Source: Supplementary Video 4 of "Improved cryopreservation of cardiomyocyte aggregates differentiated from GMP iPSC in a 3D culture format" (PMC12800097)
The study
The authors differentiate a human iPSC line (R26, from cord blood) into cardiomyocyte aggregates in 3D suspension culture, freeze them in different media with or without a 1 h pre-treatment with the ROCK inhibitor Y-27632, and assess them after thawing.

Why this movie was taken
It is part of the functional testing. By its number it should show an aggregate frozen in 10% HSA medium without Y-27632, on day 5 after thawing, stimulated at 0.5 Hz. This is unsure: the supplement lists seven videos but only five are labelled as video files, so it could be another of the stimulation movies (fresh, Y-27632 pre-treated, or 1 Hz). Electrodes sit in the buffer around the aggregates and deliver 10 mA. Single-panel greyscale transmitted-light view, no fluorescent marker; one aggregate fills most of the field. 181 frames; frame interval and scale are not given, and no clock or label is visible in the two frames seen.

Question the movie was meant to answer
Does the aggregate move during electrical stimulation, and if so, where, how much and with what timing?

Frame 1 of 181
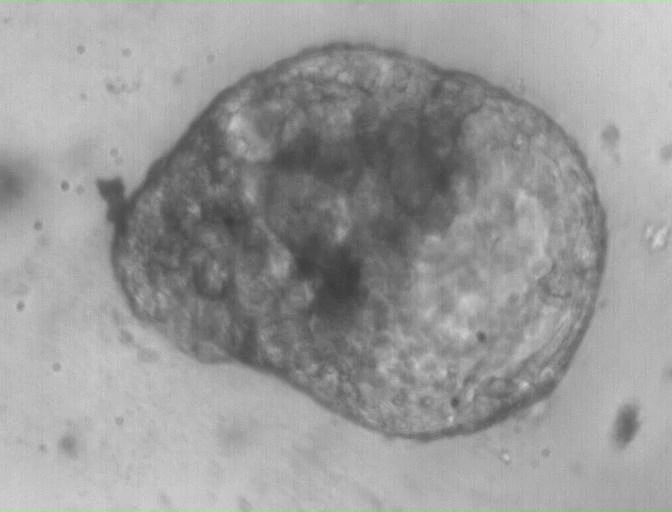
This aggregate is a small piece of human heart-like tissue, made of iPSC-derived cardiomyocytes and probably some non-muscle cells, held together by adhesion junctions. In such tissue, a current pulse depolarises the membranes, sodium channels and then L-type calcium channels open, and the calcium that enters triggers further release from the sarcoplasmic reticulum. Calcium binding to troponin lets myosin pull on actin, while gap junctions pass excitation between cells so that they shorten nearly together. Freezing can damage membranes, junctions and sarcomeres, so pacing probes whether this chain still works after thawing, if this is the movie expected. At 0.5 Hz, full capture would give one twitch every two seconds; iPSC cardiomyocytes also beat spontaneously, so only regular timing would point to pacing.

The aggregate is cohesive here, with a smooth, continuous margin and no obvious fragmentation. Its interior is uneven: the middle and narrower end are dense and scatter light strongly, so they probably hold thicker, more compact tissue, whereas the broad end is translucent behind a thin rim, perhaps looser tissue or a fluid-filled cavity. A small clump, probably dead cells or debris, clings to the narrow end. A single frame cannot show whether the muscle is relaxed or contracted, nor which region contains contractile cells.

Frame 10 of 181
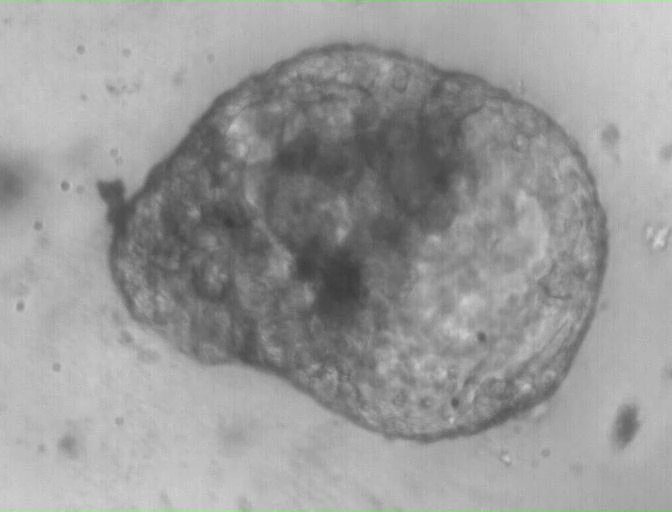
The muscle is beginning a contraction, strongest in the dense tissue of the narrow end. The aggregate stays still through frame 8, moves clearly at frame 9 and by frame 10 has made a little over half of the shift it will reach in this beat's first few frames. The shoulder of the narrow end and the bright patch beneath it are pulled inward, while the narrow tip pushes slightly outward. Particles well away from the aggregate hold still, so the field is not drifting; specks close to the shoulder follow it, probably carried by the fluid it displaces.

A quiet phase followed by quick movement fits a calcium-triggered twitch, with myosin pulling on actin and adhesion junctions passing the force on. The broad, translucent end moves too: its far rim is already shifting outward, away from the dense tissue. Outward movement looks more like soft tissue being pushed or carried than muscle shortening there, so contractile cells are probably concentrated in the dense part. Without relaxation, repetition or a pulse marker, this onset cannot be assigned to pacing or to spontaneous activity.

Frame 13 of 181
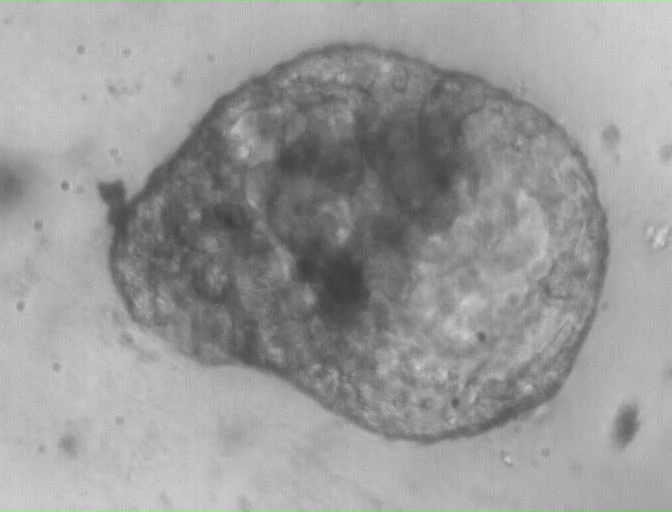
The contraction is close to its peak, with the dense tissue of the narrow end squeezed across its width. The shoulder margin and the bright patch below it are drawn inward by about 1% of the aggregate's length, and the dark mass at the centre moves toward the broad end. The largest steps fall between frames 9 and 12, and little is added by frame 13. Such slowing would fit myosin force coming into balance with the elastic resistance of the surrounding tissue, perhaps as calcium starts to be pumped back into the sarcoplasmic reticulum.

The outer margin takes full part: it moves inward at the shoulder and outward around the narrow tip and at the far rim of the broad end. The small dark spots in the broad end are carried the same way. Soft tissue keeps nearly constant volume, so muscle that narrows one part must push tissue elsewhere, which would explain the outward rim without any force made there. No relaxation is visible yet, so pacing remains untested.

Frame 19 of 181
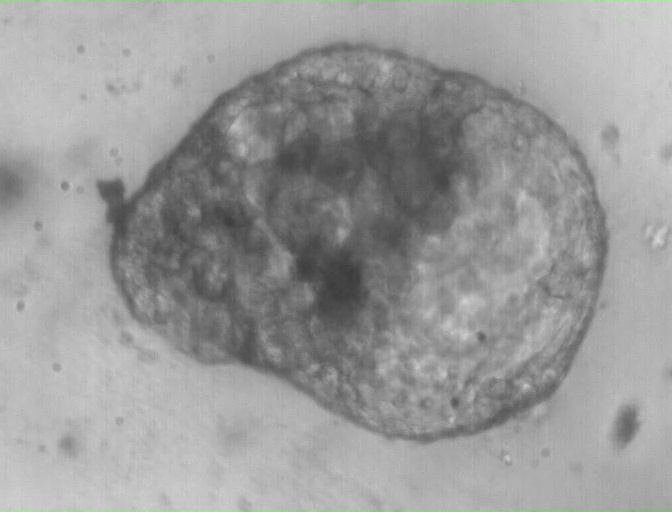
The muscle of the narrow end is relaxing, and by frame 19 the tissue has recovered roughly half of its shift. Recoil starts at about frame 16: the shoulder and the bright patch below it spread back outward, the dark central mass returns toward the narrow tip and the clump on the tip follows. The reversal shows a transient twitch and not lasting deformation or drift.

The return is spread over several frames and is somewhat slower than the shortening, most of which took about four frames. In cardiomyocytes generally, relaxation depends on SERCA and the sodium-calcium exchanger removing calcium, so that myosin lets go and stretched tissue recoils. SERCA expression is low in stem-cell-derived cardiomyocytes compared with adult ones (PMC4055054), so slow calcium removal might contribute here, but the movie does not show calcium. The far rim of the broad end comes back in step with the dense tissue, so the whole aggregate follows one cycle. One twitch still cannot separate pacing from spontaneous beating.

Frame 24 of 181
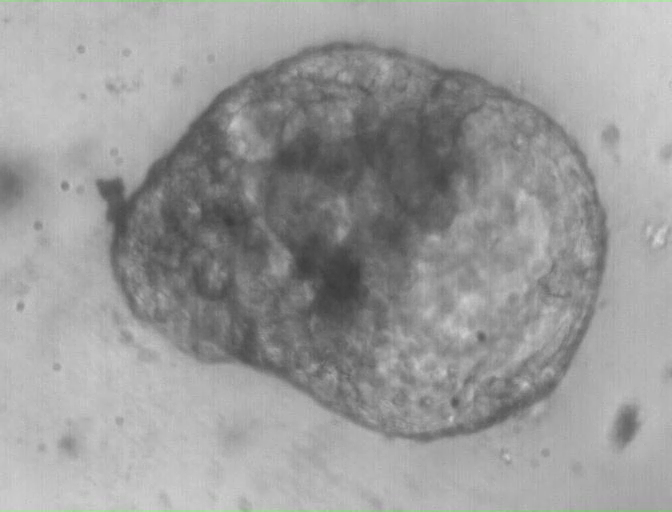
The muscle finishes relaxing and reaches rest by about frame 24. Around half of the shift was still left at frame 19; it falls to roughly a fifth to a quarter by about frame 21 and is almost gone at frame 24, with the shoulder, the dark central mass, the clump on the tip and the far rim of the broad end all back close to where they began. The whole twitch therefore lasts about 15 frames.

The last part of the return is the slowest, which would fit the remaining attached myosin heads letting go as calcium falls, together with viscous recoil of the surrounding cells and matrix; the movie cannot separate these. No second contraction starts. This argues against rapid, continuous beating. The next onset, counted from the one at frame 9, will give a first beat interval; several equal intervals would be needed to support pacing.

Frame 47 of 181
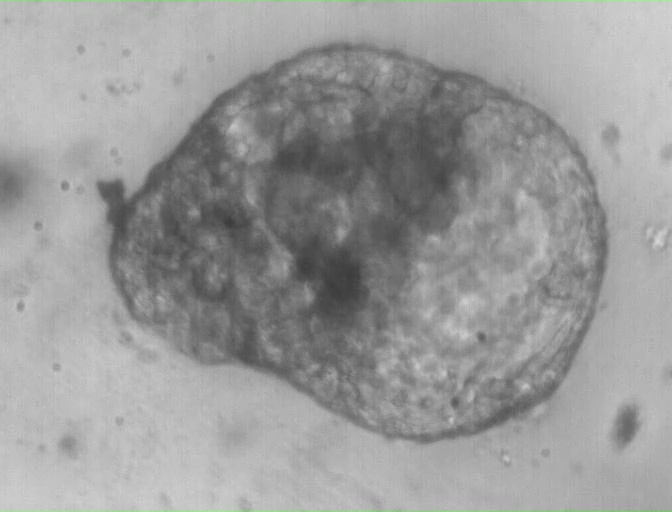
The muscle rests until about frame 45, then begins a second contraction. From frame 24 the bright patch below the shoulder, the dark central mass and the clump on the tip keep their places, so the earlier recoil was essentially complete. A small shift appears at frame 46, and by frame 47 the tissue has made about half of a full beat's movement: the shoulder is pulled inward, the narrow tip pushes slightly outward, and the far rim of the broad end moves outward with them. Distant particles stay still.

The same pattern returning suggests that these cells can be excited again after recovering, with their sodium channels and calcium stores reset. The two onsets, at frames 9 and 46, are about 37 frames apart. That would mean roughly 18 to 19 frames per second if each beat follows a 0.5 Hz pulse, but with the frame interval unknown one interval does not separate pacing from regular spontaneous beating. A third onset near frames 82 to 84 would support a steady rhythm.

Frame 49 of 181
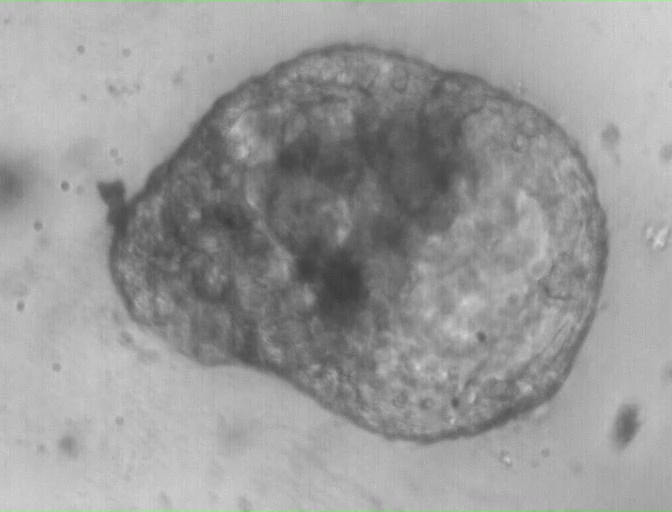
The muscle of the narrow end and middle is still shortening, which confirms the second contraction. By frame 49 the shoulder and the bright patch below it have made nearly all of their inward movement, and the pale strand beside the central dark mass looks narrower and sharper, as if tissue were being pressed together across the narrow end. Distant particles stay in place, so the tissue itself is deforming.

This rapid build-up over about four frames resembles the first twitch, fitting another calcium release that engages myosin across the same connected cells. The dark spots and far rim of the broad end are again displaced outward, the rim by more than half as far as the shoulder moves in, and at nearly the same time. Force from the dense tissue therefore reaches the whole aggregate within about a frame, too fast here to follow any spread of excitation. Relaxation has not begun, and one interval between twitches cannot establish pacing.

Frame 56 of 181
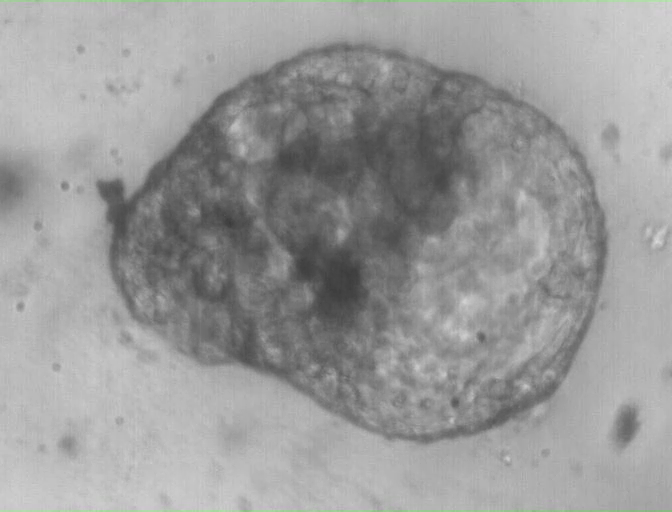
The muscle is relaxing from its second contraction and has recovered more than half of its shift by frame 56. The twitch peaks at frames 51 to 52, five or six frames after onset, as the first did, and recoil starts at about frame 53. The bright patch below the shoulder opens out again, the clump on the tip follows the tissue it sits on, and the outward-pushed rim of the broad end returns in step.

A second fast shortening followed by somewhat slower recoil in the same tissue supports repeated excitation–contraction coupling: calcium is probably being cleared again, letting myosin detach while the stretched surroundings spring back. The shift of the shoulder at peak is practically the same in both beats, so a similar amount of muscle probably took part, although transmitted light cannot show how many cells. Two twitches give only one interval, and the next onset is still needed to test the rhythm.

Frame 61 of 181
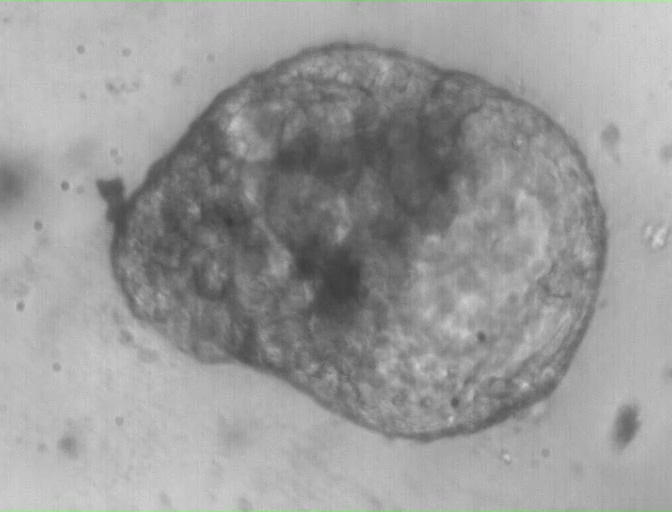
The muscle completes its second relaxation and is close to rest by frame 61. About a third or more of the shift was still left at frame 56; over these five frames the bright patch below the shoulder, the dark central mass, the clump on the tip and the far rim of the broad end ease back almost to their resting places. No new shortening has begun.

This beat ran from onset at frame 46 to near-rest by about frame 61, roughly 15 frames, much like the first (frame 9 to 24). A similar duration suggests that calcium removal and elastic recoil were about as fast both times, so the muscle shows no obvious fatigue or lasting contracture, though two beats are a weak test. A rest after each beat is consistent with a slow rhythm, but not evidence of pacing; a third onset near frames 82 to 84 would support regular timing.

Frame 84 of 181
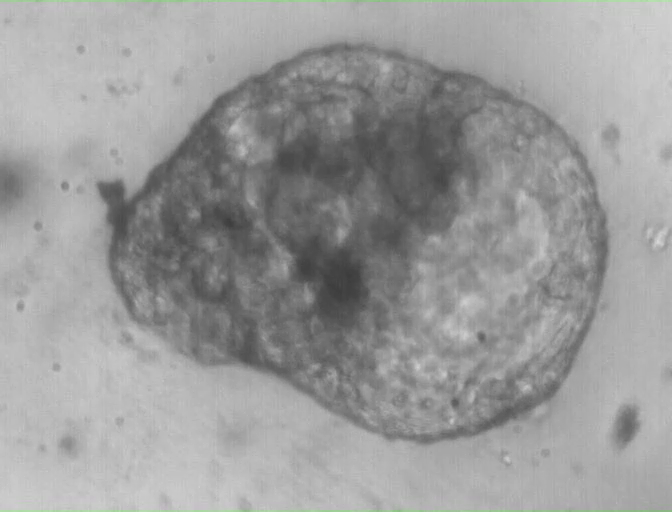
The muscle rests until about frame 80, then starts a third contraction at frames 81 to 82, which is well under way by frame 84, with about two-thirds of the movement made. The shoulder and the bright patch below it are pulled inward, the pale strand beside the central dark mass becomes narrower and sharper, and the narrow tip bulges very slightly outward. The same cells have therefore probably released calcium again and engaged myosin after a full rest.

The onset comes close to when it was predicted, so the two intervals are similar, about 36 to 37 frames each. That supports a steady rhythm and fits pacing, but a regular spontaneous pacemaker would look the same without a pulse marker or known frame rate. The broad end is displaced again: its dark spots and far rim shift outward together with the start of shortening, as in the first two beats, which fits tissue pushed by the dense muscle.

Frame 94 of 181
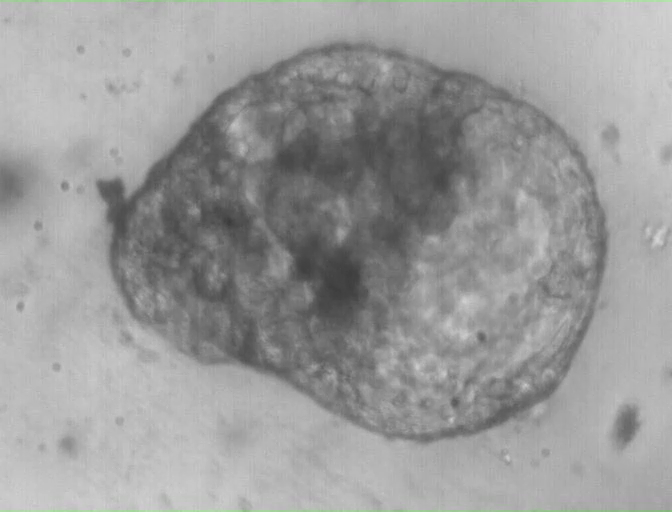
The muscle reaches the peak of its third contraction at about frames 87 to 88, then relaxes quickly. Recoil is under way by frame 90, half of the shift is gone by about frame 92, and only about a fifth remains at frame 94. The bright patch below the shoulder spreads back, the dark central mass returns toward the tip, and distant particles keep their places. Myosin force probably falls here as calcium is cleared, letting stretched tissue recoil.

The far rim of the broad end, pushed outward at peak, comes back in step, and the folds just inside it shift and change contrast with it. This shows that the broad end is mechanically coupled to the dense tissue. Its area does not shrink at peak but grows by a fraction of a percent, which argues against strong shortening of its own, although weakly contractile cells there cannot be excluded. Pacing remains unproven.

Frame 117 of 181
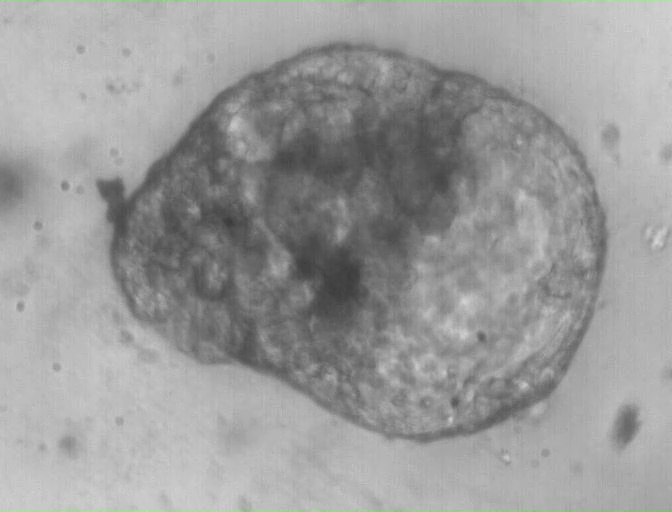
The muscle finishes its third relaxation soon after frame 94, then rests through frame 117. The bright patch below the shoulder and the pale strand settle by about frame 98, and after that they change no more than neighbouring frames differ. Calcium has therefore probably fallen low enough for myosin to let go, and the tissue returns to about the same shape as after earlier beats, with no sign of lasting contracture.

The far rim of the broad end rests too, back at its place from before the beat, so its outward movement belongs to the contraction and leaves nothing behind. At frame 117 there is no sign yet of a fourth contraction; an onset around frames 118 to 121 would match the earlier intervals. The long quiet phase fits slow pacing or a slow spontaneous rhythm equally well.

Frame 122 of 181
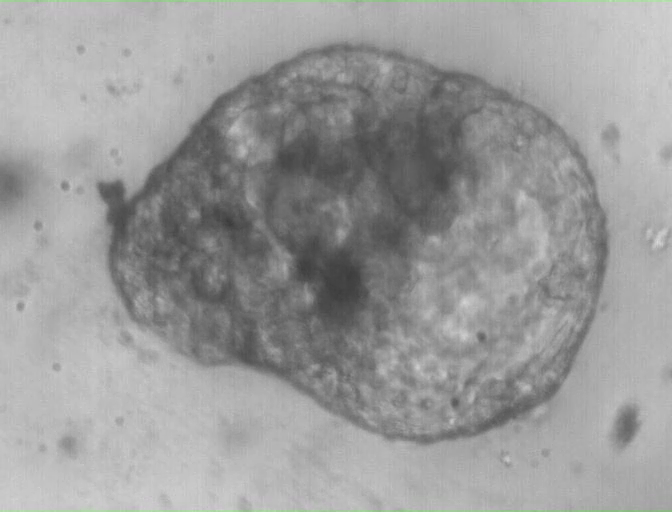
The muscle starts its fourth contraction at frame 120 and by frame 122 has made about three-quarters of the movement. The tissue is at rest through frame 119. The shoulder and the bright patch below it are then pulled inward, the pale strand beside the central dark mass sharpens, and the narrow tip bulges very slightly outward, as in the third beat. The same connected cells have therefore probably been depolarised again, releasing calcium that lets myosin pull.

The onsets at about frames 9, 46, 82 and 120 are now 36 to 38 frames apart. Such regularity strengthens the case for pacing at 0.5 Hz, which would require about 18 to 19 frames per second, but a steady spontaneous pacemaker remains possible. The far rim of the broad end is pushed outward from the first frames of shortening, so it is displaced tissue, and a change of focus alone would not explain it.

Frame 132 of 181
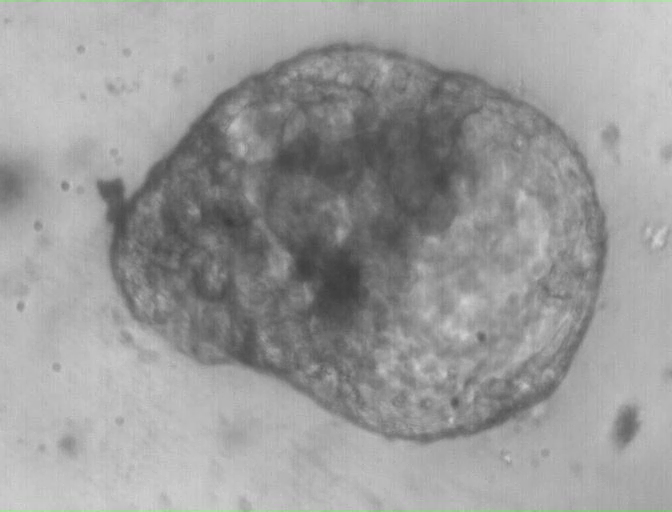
The muscle reaches the peak of its fourth contraction at about frames 124 to 126, begins to relax by frame 127 and has recovered about four-fifths of the shift by frame 132. Roughly half of the recoil is done by frame 129 to 130: the bright patch spreads, while the dark central mass eases back toward the narrow tip. Myosin is probably letting go here as the cells clear calcium, so the stretched tissue recoils.

Recoil begins about seven frames after onset and is half complete at about ten, as in the earlier beats, so the cells show no obvious slowing of relaxation from one beat to the next. The far rim of the broad end moves back inward on the same schedule, as expected if it is pushed out by the dense tissue and returns when that tissue lets go. The similar course cannot separate pacing from a steady spontaneous rhythm.

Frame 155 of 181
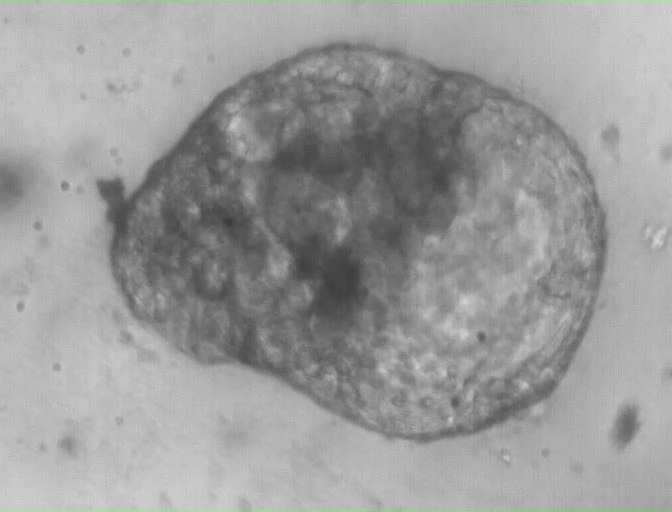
The muscle finishes its fourth relaxation soon after frame 132, then rests through frame 155. The bright patch below the shoulder and the dark central mass settle very slightly by about frame 136, and after that they change no more than neighbouring frames differ. Calcium has probably returned to its resting level, so few myosin heads remain attached and the tissue recovers much the same shape as after earlier beats, with no visible contracture.

The long rest, with no extra twitch in either the dense tissue or the broad end, gives no sign of a faster spontaneous rhythm breaking in between beats, nor of a second group of cells firing on its own. If the interval of about 37 frames holds, a fifth contraction should start near frame 157.

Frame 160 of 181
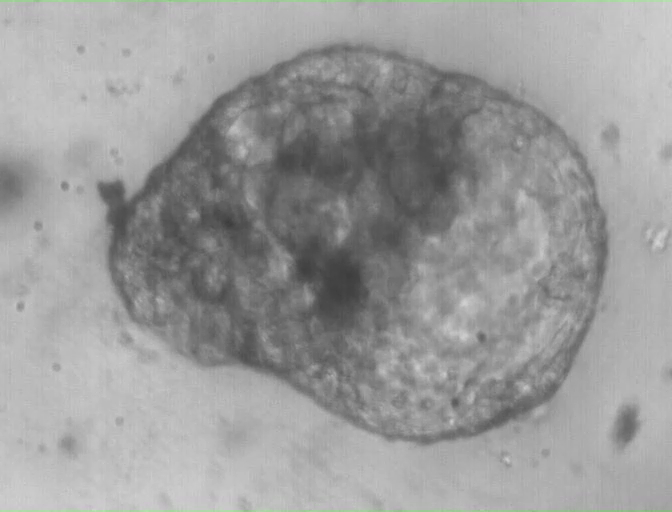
The muscle starts its fifth contraction at about frame 158, close to the predicted time, and by frame 160 has made about three-quarters of the movement. The tissue is at rest through frame 157. The shoulder and the bright patch below it are then drawn inward, the pale strand narrows, the narrow tip bulges slightly outward, and the clump is carried along with the tissue it sits on. The same cells have probably fired again, with calcium release engaging myosin within two or three frames, while particles far from the aggregate stay still.

Onsets at about frames 9, 46, 82, 120 and 158 now give four intervals of 36 to 38 frames, with no missed or extra beat. Stem-cell-derived cardiomyocytes beating on their own generally show some beat-to-beat variability (PMC6773847), so pacing with one-to-one capture is the likelier reading, though unproven without a pulse marker. The far rim of the broad end again moves outward with the shortening, so it is displaced and not merely refocused.

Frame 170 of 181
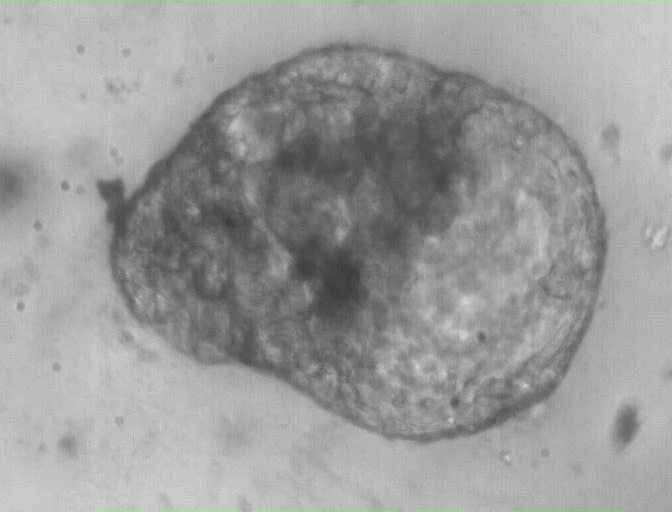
The muscle reaches the peak of its fifth contraction at about frame 163, begins to let go by frame 165 and is most of the way back to rest by frame 170. Half of the shift is already gone at about frame 167. By frame 170 the bright patch has opened, and the dark central mass and the clump on the tip have eased back, while distant particles stay nearly fixed. Calcium has probably fallen enough for most myosin to detach and the tissue to recoil.

Peak at about five frames after onset and half-relaxation at about ten match the four earlier beats, and the shoulder is pulled in about as far each time, so the cells show no obvious fatigue in developing or releasing tension. The far rim of the broad end swings out and back on the same schedule. The beat's course does not itself distinguish paced from spontaneous firing.

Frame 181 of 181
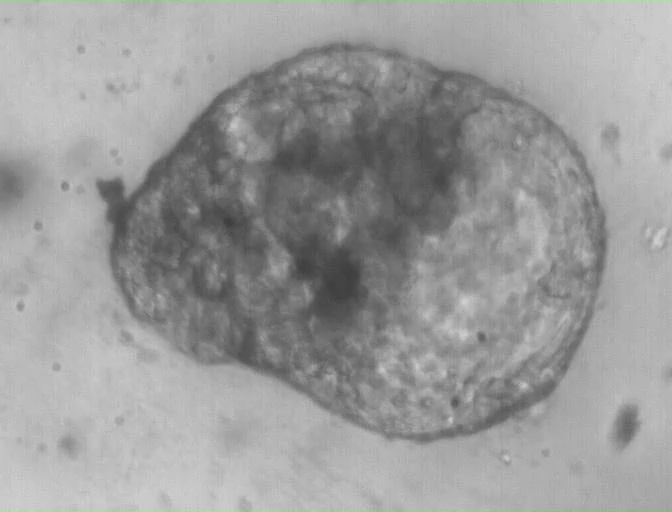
The muscle completes its fifth relaxation by about frame 173 to 175, then rests until the movie ends. The bright patch below the shoulder and the dark central mass settle only very slightly, then change no more than neighbouring frames differ. The tissue thus regains its earlier resting shape, so calcium has probably fallen low enough for most myosin heads to detach, with no visible contracture after five beats.

The movie shows five nearly identical contractions 36 to 38 frames apart, with shortening in about four frames, a brief peak and somewhat slower recoil. The narrow end is squeezed across its width, the middle shrinks slightly, and the broad end is pushed outward, probably passively. In the companion Video 5 the same aggregate beats about every 19 frames, half this interval, which fits the listed 0.5 and 1 Hz pair at about 18 to 19 frames per second. A rhythm that doubles in step with the stimulator is hard to explain by a spontaneous pacemaker, so one-to-one capture is well supported, although no pulse is visible.

